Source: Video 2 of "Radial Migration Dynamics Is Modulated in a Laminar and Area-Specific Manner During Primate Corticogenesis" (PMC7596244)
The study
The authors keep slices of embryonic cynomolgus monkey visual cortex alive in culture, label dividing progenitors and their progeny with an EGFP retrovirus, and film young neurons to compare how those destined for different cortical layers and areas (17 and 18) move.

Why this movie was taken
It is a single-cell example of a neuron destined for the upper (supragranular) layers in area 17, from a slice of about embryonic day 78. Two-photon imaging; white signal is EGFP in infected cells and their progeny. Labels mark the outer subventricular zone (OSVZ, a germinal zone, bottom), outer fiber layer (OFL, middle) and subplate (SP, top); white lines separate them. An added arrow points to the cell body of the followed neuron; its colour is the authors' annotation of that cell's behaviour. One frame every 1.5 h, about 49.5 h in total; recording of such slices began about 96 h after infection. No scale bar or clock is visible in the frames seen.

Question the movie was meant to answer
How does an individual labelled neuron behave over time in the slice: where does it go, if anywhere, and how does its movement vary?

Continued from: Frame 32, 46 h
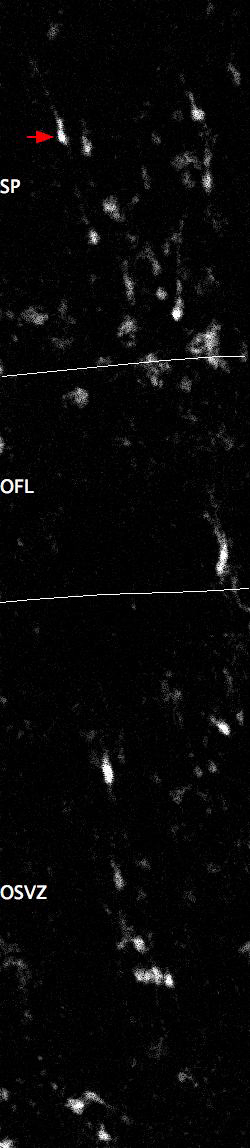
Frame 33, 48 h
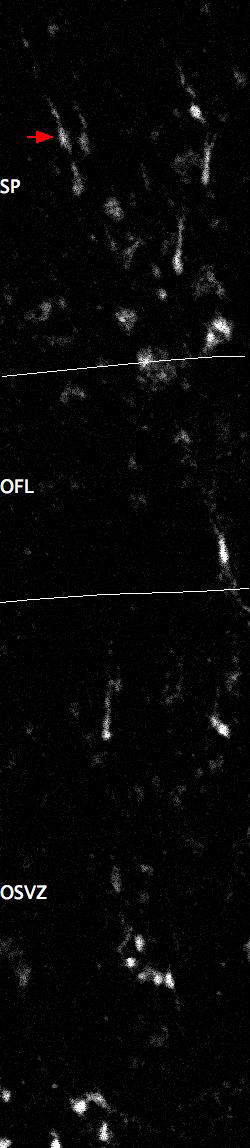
The followed neuron pauses again after its jump, its soma holding nearly the same position in the SP while a tapered process still points toward the cortical plate. Most likely the nuclear pull has stopped while outward polarity persists, the same alternation as before. Its soma is dimmer, probably from a shift in focus, so I would not read EGFP loss. The second neuron beside it also stays put, and the unchanged marker suggests a brief stop within the faster phase.

Other neurons use this interval to move. The lower SP neuron that was compact behind a long process advances about two soma lengths along that process, its soma now drawn out. Another SP neuron probably jumps to just behind the followed pair. The spindle-shaped OSVZ neuron gains more than one length, with a long process reaching toward the OFL, while two outer SP neurons hold position and the neuron just inside the OFL creeps. The probably glial cell at the OFL–SP border gathers into two bright lobes, continuing its remodeling.

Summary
Newborn neurons travel from the germinal zone toward the cortical plate by extending a leading process and then drawing the nucleus after it. The followed neuron started deep in the OSVZ at 0 h, waited briefly, then climbed in uneven steps, passing a rounded neighbor by about 7.5 h. It entered the OFL by 16 h in its longest single jump, about six soma lengths, slowed just inside it, and crossed into the SP between 22 and 24 h. Its process repeatedly entered new territory before its soma, and swellings ahead of the soma at 20 and 27 h probably received the nucleus. In the lower SP it almost stopped from 24 to 36 h, gaining only two to three soma lengths in all, while its process still pointed outward. It then jumped about three lengths by 38 h and one and a half to two by 40, 44 and 46 h, nearly stopping after each. At 48 h it was still in the SP, short of the cortical plate. Neighbors moved on their own schedules.

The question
For this cell, the movie answers clearly: it migrates radially outward from the OSVZ through the OFL into the SP (0, 12, 26 and 48 h), with no visible reversal, alternating between jumps and pauses. Nearly four-fifths of its net advance came by 24 h. It then nearly stood still until 36 h. The authors mark 28–36 h, about 9 h of it, as a pause, though the soma was already halted at 24–27 h apart from one step. It resumed at 38 h. That first jump matched its longer OFL steps, but later ones were shorter and alternated with near-stops, so average progress after the stall was a little under half that of the first 24 h. The cause, its final layer, and whether the pattern is typical of supragranular or area 17 neurons remain unanswered. Sampling every 1.5 h hides individual nuclear movements.

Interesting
First, the neuron stalls in the lower SP without losing its outward process, while another neuron climbs from the OSVZ into the OFL (28–34 h), so the slice as a whole had not stopped. Local SP signals or an internal program could suspend nuclear pulling while guidance persists. The stall is clear, its cause unknown. Labeling nucleus, centrosome and myosin, and aligning many cells by border crossing or by age, could separate these.

Second, from 38 to 48 h jumps and near-stops strictly alternate from frame to frame, an apparent cycle of about 3 h. This could be a cycle of process extension, anchoring and nuclear pull, and in other cortical neurons repeated dilation, nuclear elongation and nuclear advance give saltatory movement (PMC5532600). I am confident of the alternation but not the period, because two intervals is the shortest cycle this sampling can show and a faster rhythm could look the same. Imaging every few minutes, with myosin or microtubule inhibition, would test it.

Third, irregular, branched bodies near the OFL–SP border remodel rapidly (24–28 h and 44–48 h). They may be glia contacting or clearing cells; microglia in fetal primate germinal zones have thick processes and can envelop progenitors (PMC8501267), but identity and continuity here are uncertain. Microglial and astroglial staining after imaging would identify them, and microglial depletion would test effects on migration.

